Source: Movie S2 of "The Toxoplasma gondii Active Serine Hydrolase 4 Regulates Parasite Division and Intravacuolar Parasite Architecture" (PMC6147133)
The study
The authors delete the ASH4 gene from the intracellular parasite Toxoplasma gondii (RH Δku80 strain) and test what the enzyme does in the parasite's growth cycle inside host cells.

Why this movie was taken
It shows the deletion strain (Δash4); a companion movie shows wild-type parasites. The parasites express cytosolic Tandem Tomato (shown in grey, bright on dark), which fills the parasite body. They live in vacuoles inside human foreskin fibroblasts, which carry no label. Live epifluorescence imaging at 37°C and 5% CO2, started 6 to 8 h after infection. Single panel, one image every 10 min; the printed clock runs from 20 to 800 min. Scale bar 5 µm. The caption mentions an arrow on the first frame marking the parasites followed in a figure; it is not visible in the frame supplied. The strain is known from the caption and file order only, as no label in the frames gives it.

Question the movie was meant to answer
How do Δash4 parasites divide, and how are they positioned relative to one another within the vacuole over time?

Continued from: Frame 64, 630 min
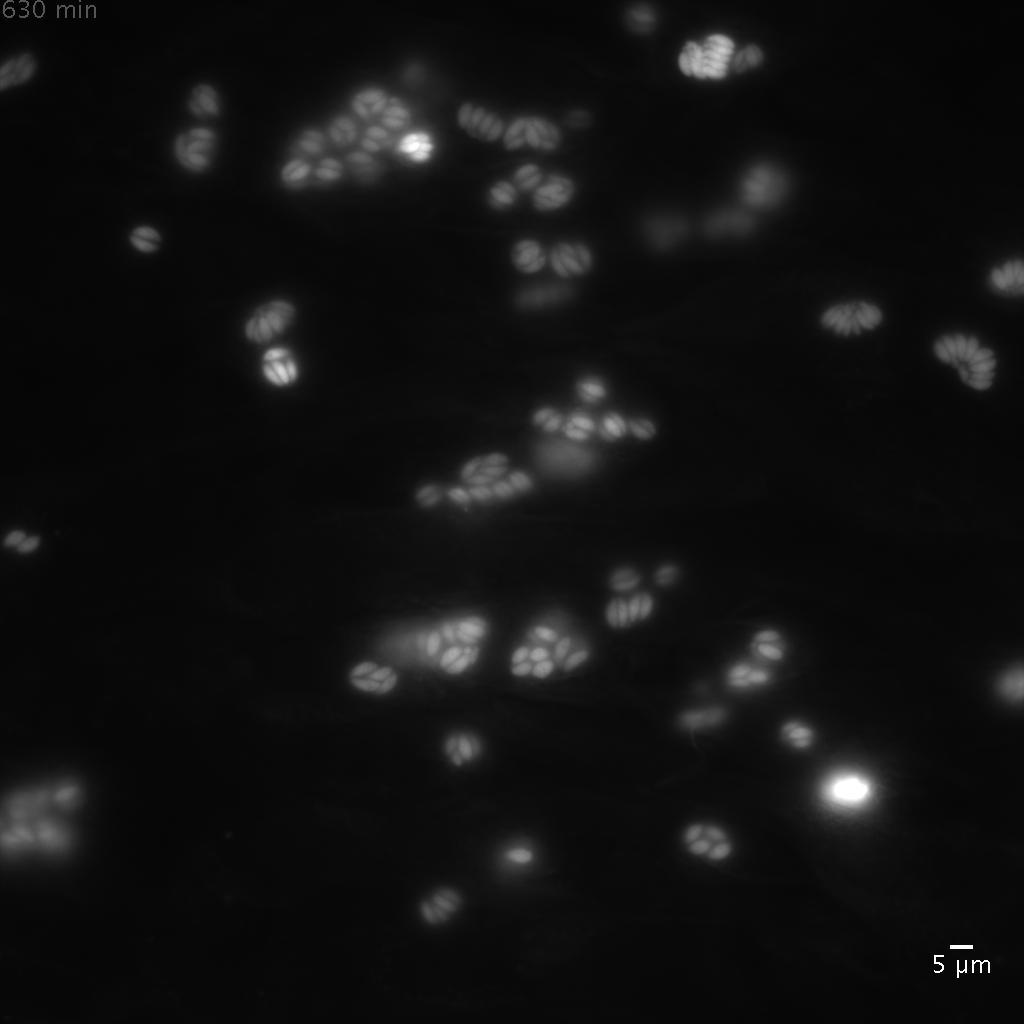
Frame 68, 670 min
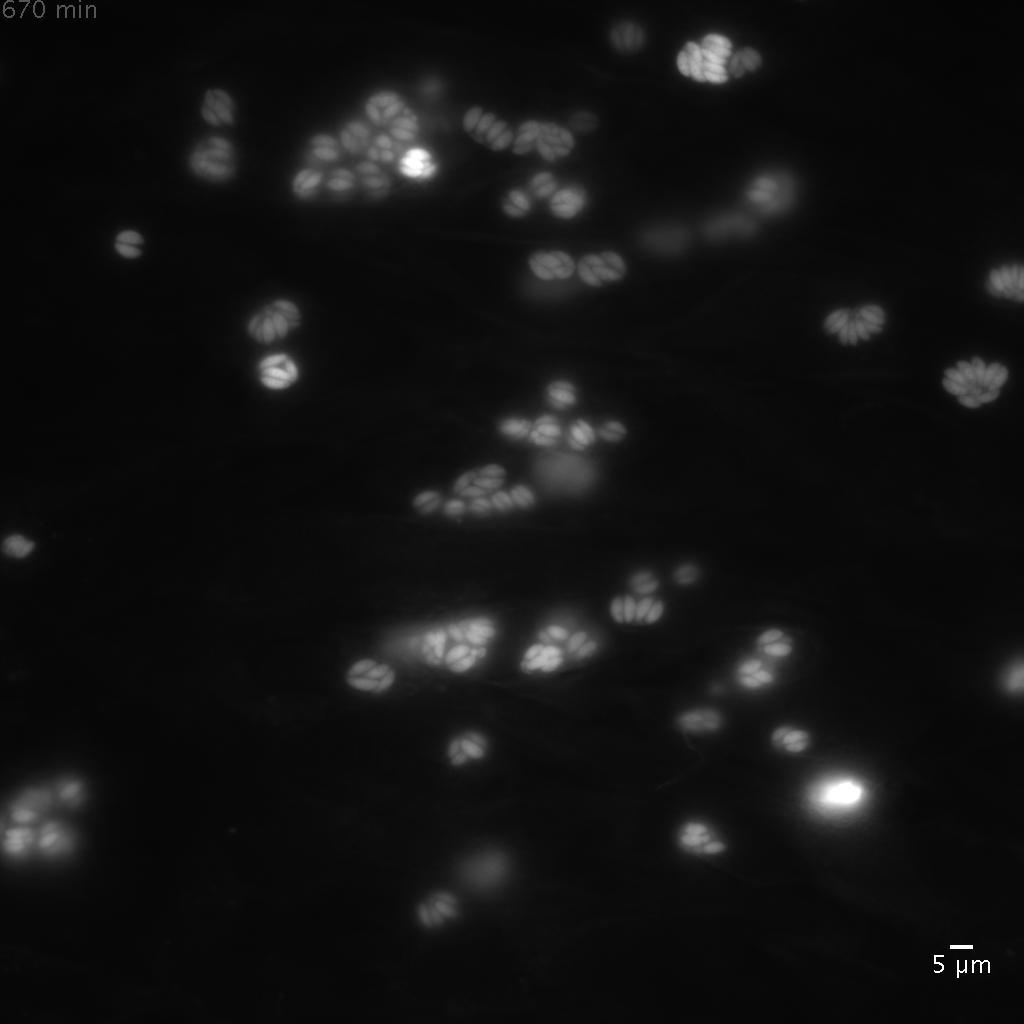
The Δash4 parasites can gather into a rosette-like arrangement, so open rows are not their only eight-cell form. The eight-cell clone near the right edge keeps its curved row through about 650 min, then folds within 10 min into a compact fan, and by 670 min its plump cells radiate from a common side. No new division is needed to explain this. Its cells probably remain linked at their basal ends, allowing the row to bend and gather, perhaps pushed by host-cell movement. Part of the change could be the vacuole turning to face us.

The lower-right clone probably enters its third division: four plump cells, still countable at 640 min, break into many slender lobes by 650 min, about 350 min after its second doubling. Its cells then overlap, so eight cannot be counted, and one projects outward by 670 min.

The right-edge clone's neighbour opens into an arc of at least six lobes, supporting a third division there. In the upper-middle pair of clones, the rounder left one, which already shows more than two bodies at 630 min, opens to a clear four by 670 min, more likely by turning than by dividing. The central string stays nearly end to end, and some of its units now show a lengthwise cleft, consistent with each being a daughter pair.

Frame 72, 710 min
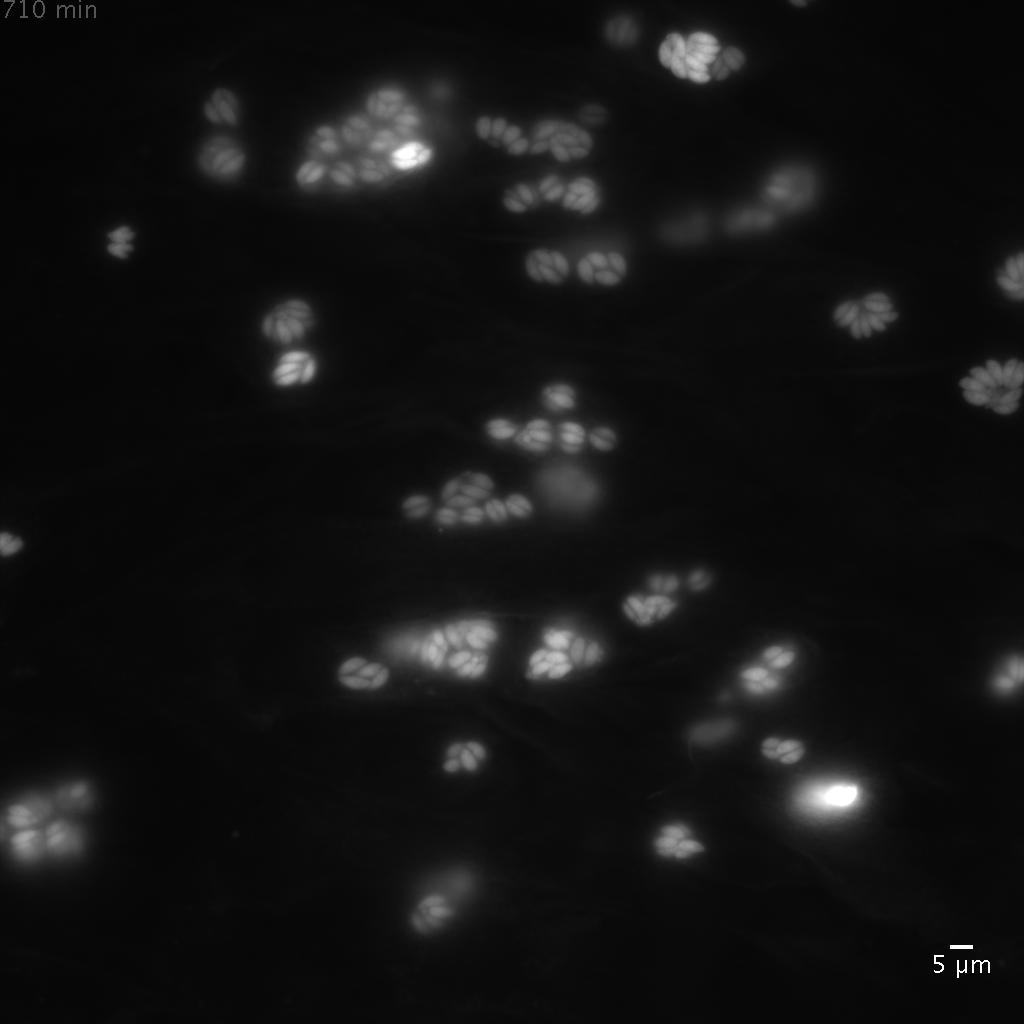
The Δash4 vacuoles keep dividing on separate clocks. The isolated pair at far left, two sisters until about 690 min, becomes notched at 700 min and shows about four lobes by 710 min, probably as both mothers release daughters in a late second division; this vacuole showed its first two bodies at about 180 min, so its cycle has taken nearly 9 h. The four-cell row right of centre stays parallel to 690 min, then its plump cells break into many small lobes at 700 to 710 min, a probable third division about 6.5 h after its second.

The central string now resolves into four short pairs set end to end, each of two parallel bodies, by 690 to 710 min. It therefore holds about eight parasites, and each pair probably comes from one mother: daughters stay side by side even when the clone as a whole is strung out.

Arrangement also changes without division. The right-edge clone's cells now radiate around a dim centre, so its rosette-like form lasts and continues to develop. An upper-middle four-cell stack loosens into a staggered string while its arc-shaped neighbour rounds up. The lower-right clone pulls in its projecting cell and stays a lobed, overlapping cluster. Such changes suggest flexible attachment or vacuole turning rather than permanent dispersal.

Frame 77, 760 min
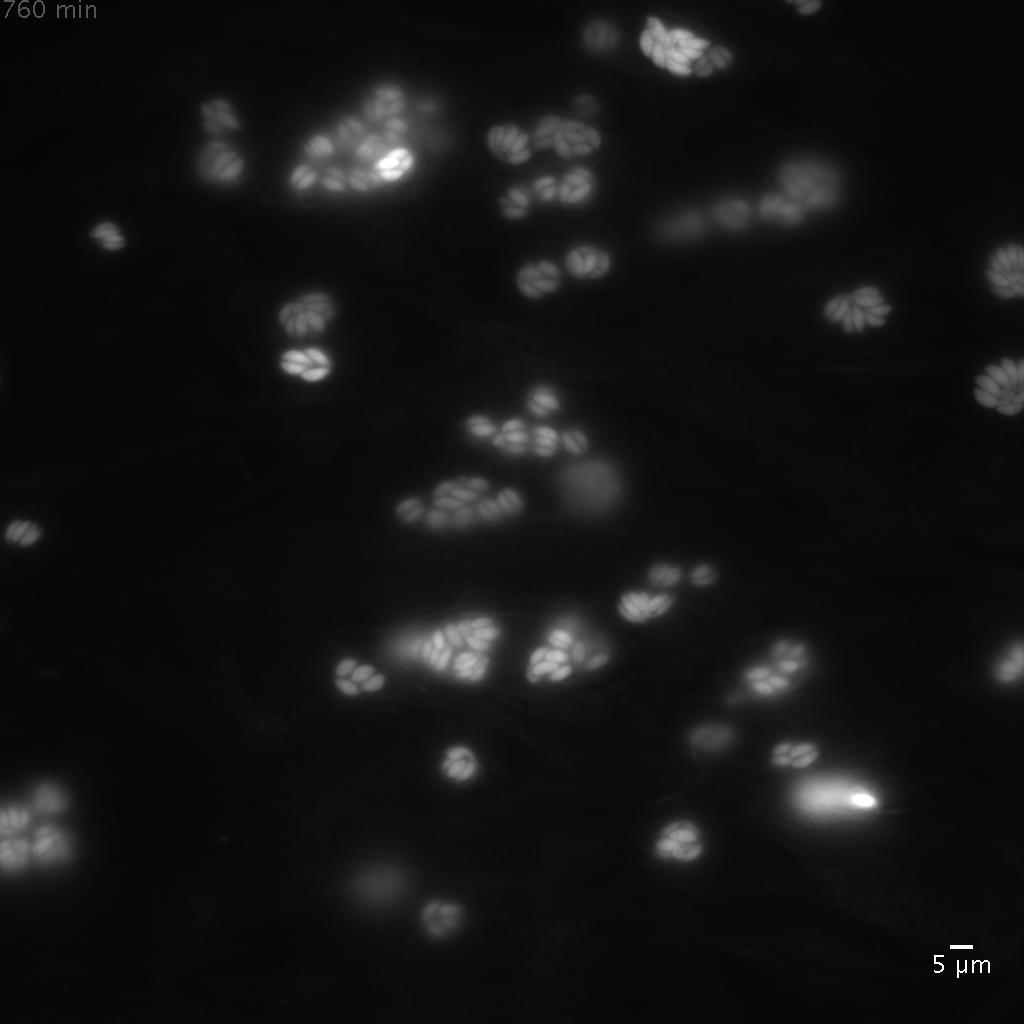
The Δash4 parasites continue into a third division, clone by clone, and three show it between about 720 and 740 min. The upper-middle staggered string of four cells is intact at 710 min, begins to break up at 720 min and by 730 min is a broader group of slimmer bodies packed side by side, which stays that way to 760 min. Daughters have probably emerged from all the mothers almost together, so loosening into a string did not prevent synchronous division. Below it, a clone with four plump, well-separated cells at 720 min becomes a ball of many small lobes by 730 min, and an isolated four-cell clone below the central cluster does so by 730 to 740 min. Eight bodies cannot be counted with certainty in any of them. The row right of centre keeps its narrow, crowded cells, strengthening the division reading.

Elsewhere, cells mainly rearrange. The left clone's bright neighbour opens into two splayed pairs by 740 min, still with about four cells. The notched far-left clone now forms a short stack of about four, supporting its second division. The right-edge clone stays radial, and the vacuole above it, now further in view, also shows many cells radiating. Rosette-like packing is therefore possible without ASH4, alongside looser stacks and arcs.

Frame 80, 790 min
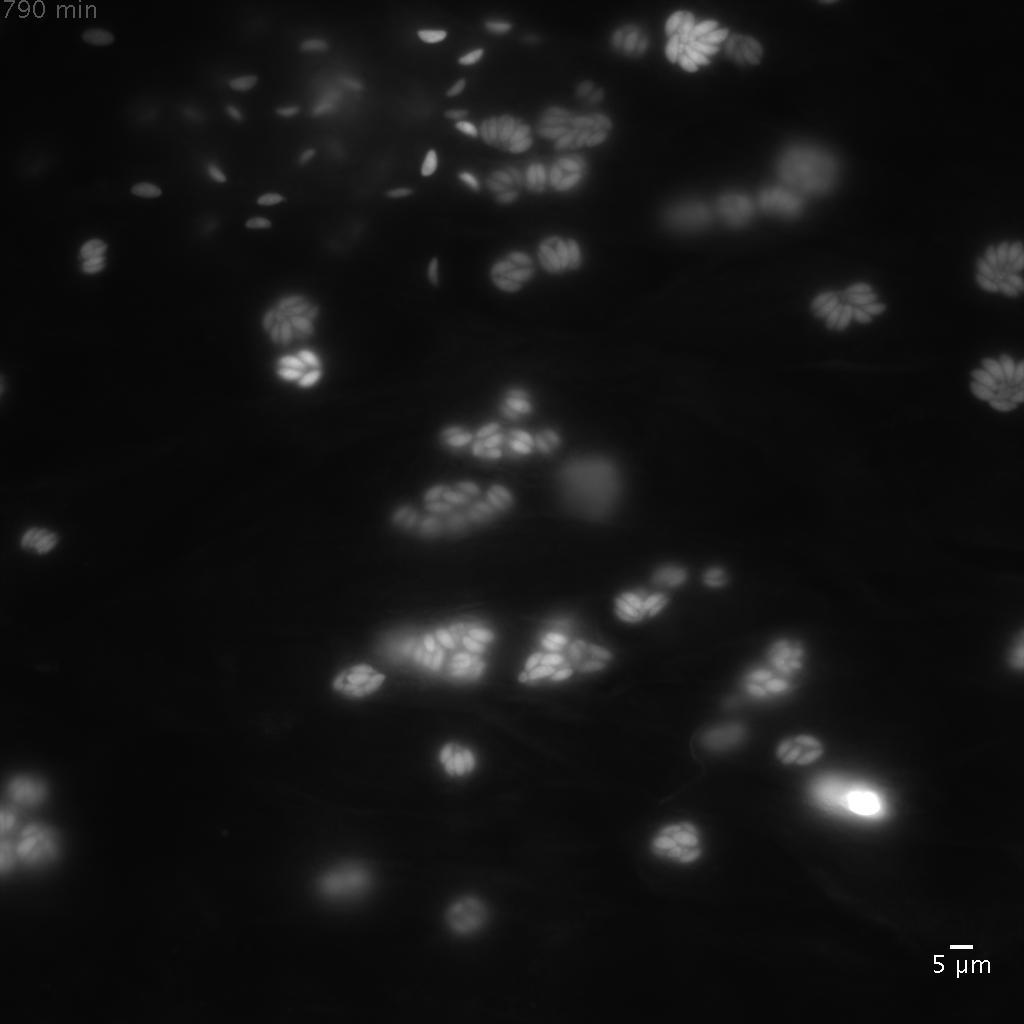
Δash4 parasites egress: every vacuole in the crowded upper-left cluster gives way between 760 and 770 min, releasing single, slender tachyzoites. They are already scattered when first seen, keep changing position through 790 min and spread over roughly 90 to 100 µm, so sisters can detach and probably glide actively, although passive drift could contribute. The two vacuoles just left of the cluster empty too, with only a few bodies left there at 770 min. Such simultaneous release from many small vacuoles suggests a signal shared across one host cell, perhaps its lysis. In other work, falling potassium and rising parasite calcium trigger motility and secretion of a pore-forming protein that breaches the vacuole [PMC4223073]. Some escapees come to rest beside intact vacuoles in the upper middle, but invasion is not demonstrated.

Clones elsewhere stay enclosed. The bright top clone gathers from a stack into a radial group by 790 min. A four-cell clone at the left of the lower central cluster breaks into more lobes at 770 to 780 min, probably its third division, so division continues in vacuoles that have not ruptured. ASH4 is therefore not essential for egress, but dispersal efficiency needs the wild-type comparison.

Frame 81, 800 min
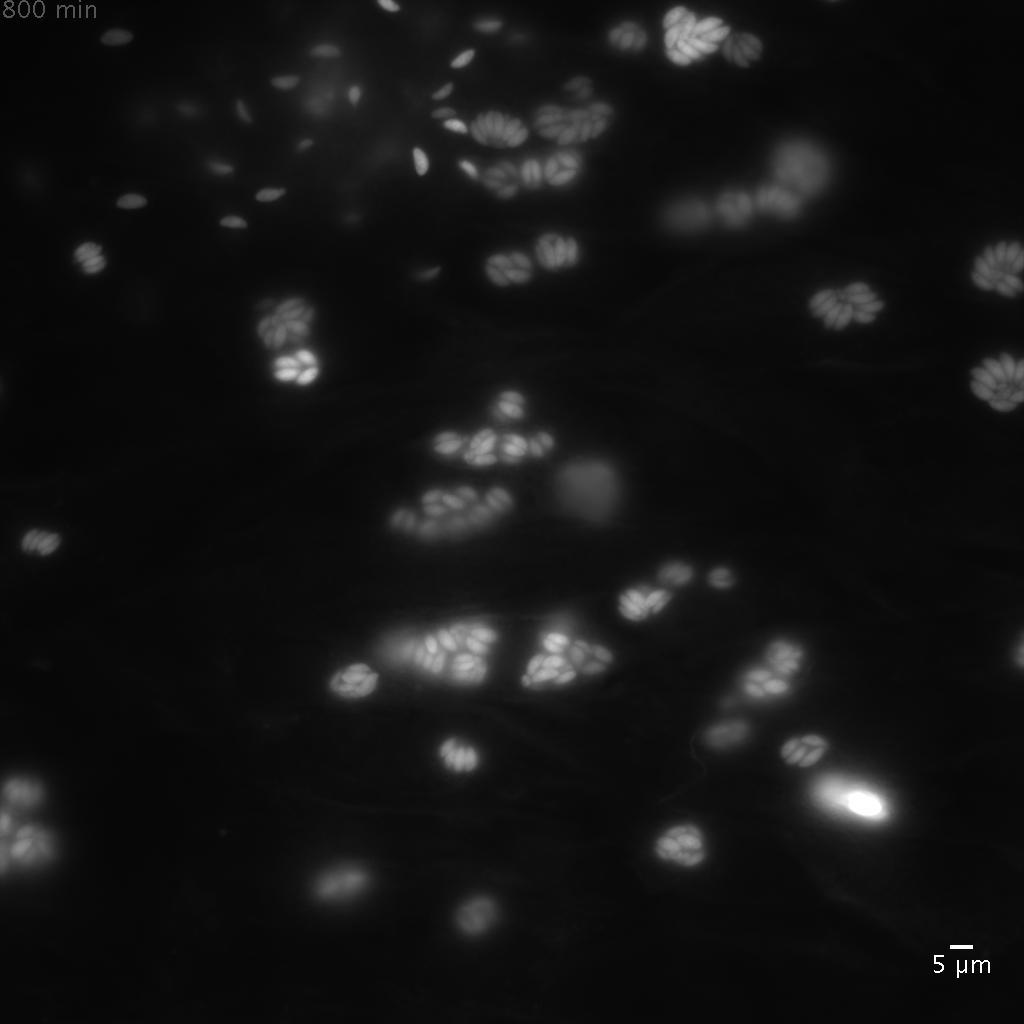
The released Δash4 tachyzoites are mostly settling. Where I can match them, they shift or turn by about a body length or less over 10 min, far less than steady gliding would carry them (around 1 µm/s in other work), although short trips between frames would be missed. The bright parasites beside the upper-middle vacuoles shift the same small distance and direction as those vacuoles, so they are probably attached to, or already inside, that host cell. Entry takes under a minute in other work, but this cytosolic marker cannot show it.

No new egress or division is countable. Enclosed clones keep rearranging: one upper-middle vacuole turns from a rounded group into two opposed pairs, while the dim left clone loosens into an uneven cluster. The radial clones at the right edge hold their form. By the end, Δash4 parasites have divided, egressed and shown both open and rosette-like arrangements; whether these are less ordered or less tightly joined than normal requires the wild-type movie.

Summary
Tachyzoites lacking ASH4 grow inside fibroblast vacuoles and double in rounds. In other work, this is endodyogeny: two daughters form inside the mother, consume her and stay joined basally. The cytosolic Tandem Tomato shows only their emergence, a 20 to 30 min phase in which sisters splay, break into small lobes and resolve as twice as many slimmer cells. At 20 min, clones hold paired sisters or apparent singles. From about 200 to 320 min, the first clones reach four cells; others follow through 710 min, each vacuole on its own schedule while sisters within it usually double together. Third divisions run from about 540 to 780 min, some 5.5 to 7 h after the second in the clones I could follow, so replication is not obviously slowed; the right-edge clone shows about eight cells by 630 min. Between divisions, parasites rearrange: rows open, tilt into strings or gather. The right-edge row folds into a fan at 650 to 660 min, then becomes radial by 710 min. Between 760 and 770 min, an upper-left cluster egresses and releases single tachyzoites, which have largely settled by 800 min.

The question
Δash4 parasites divide from two to four to about eight cells, with sisters roughly synchronous; this part is answered fairly clearly (200 to 320 min, 540 to 780 min), although the budding itself is invisible. Sisters begin side by side, and many four-cell clones then form rows, fans or loose stacks rather than rosettes (320, 480, 560 min). At about eight cells, forms range from a curved row (630 min) and a string of four pairs (710 min) to radial groups (710, 800 min), so positioning is variable and changeable. Flat images and turning vacuoles can disguise a rosette as a row. The companion wild-type movie also contains an open four-cell row (400 to 510 min) that becomes a rosette by about 650 min, and elongated stacks, so rows alone are not a mutant trait. The movie therefore answers positioning only partly: whether open forms are more frequent without ASH4 requires blind scoring of many vacuoles in both strains.

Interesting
1. The upper-left vacuoles, many of them small, egress within one 10 min interval while clones elsewhere stay enclosed. They probably share a host cell whose lysis or ionic change triggered them all; I am fairly confident of the coordination, not of the trigger. Host-membrane and parasite-calcium reporters, imaged every few seconds, would test this.

2. An open row becomes rosette-like within 10 min, without new division, and a strung-out central clone reaches about eight cells as four end-to-end pairs (590 to 710 min). Sisters may be flexibly joined at their basal ends, so rows and rosettes could be two shapes of one linked clone, with the newest daughters held most closely; confidence is moderate, because rotation could contribute. A residual-body marker with 3D imaging would test it, and photobleaching one sister would show whether cytoplasm is shared.

3. Adjacent left-hand clones reach four cells about 160 min apart (by about 260 and from 410 to 420 min); the earlier one probably reaches eight by about 630 min, while the later one still has about four near the end. Local host conditions alone may not set cycle timing. Confidence is moderate: they may occupy different cells or have invaded at different times. A host-membrane label, synchronised infection and a daughter-scaffold marker would separate these.

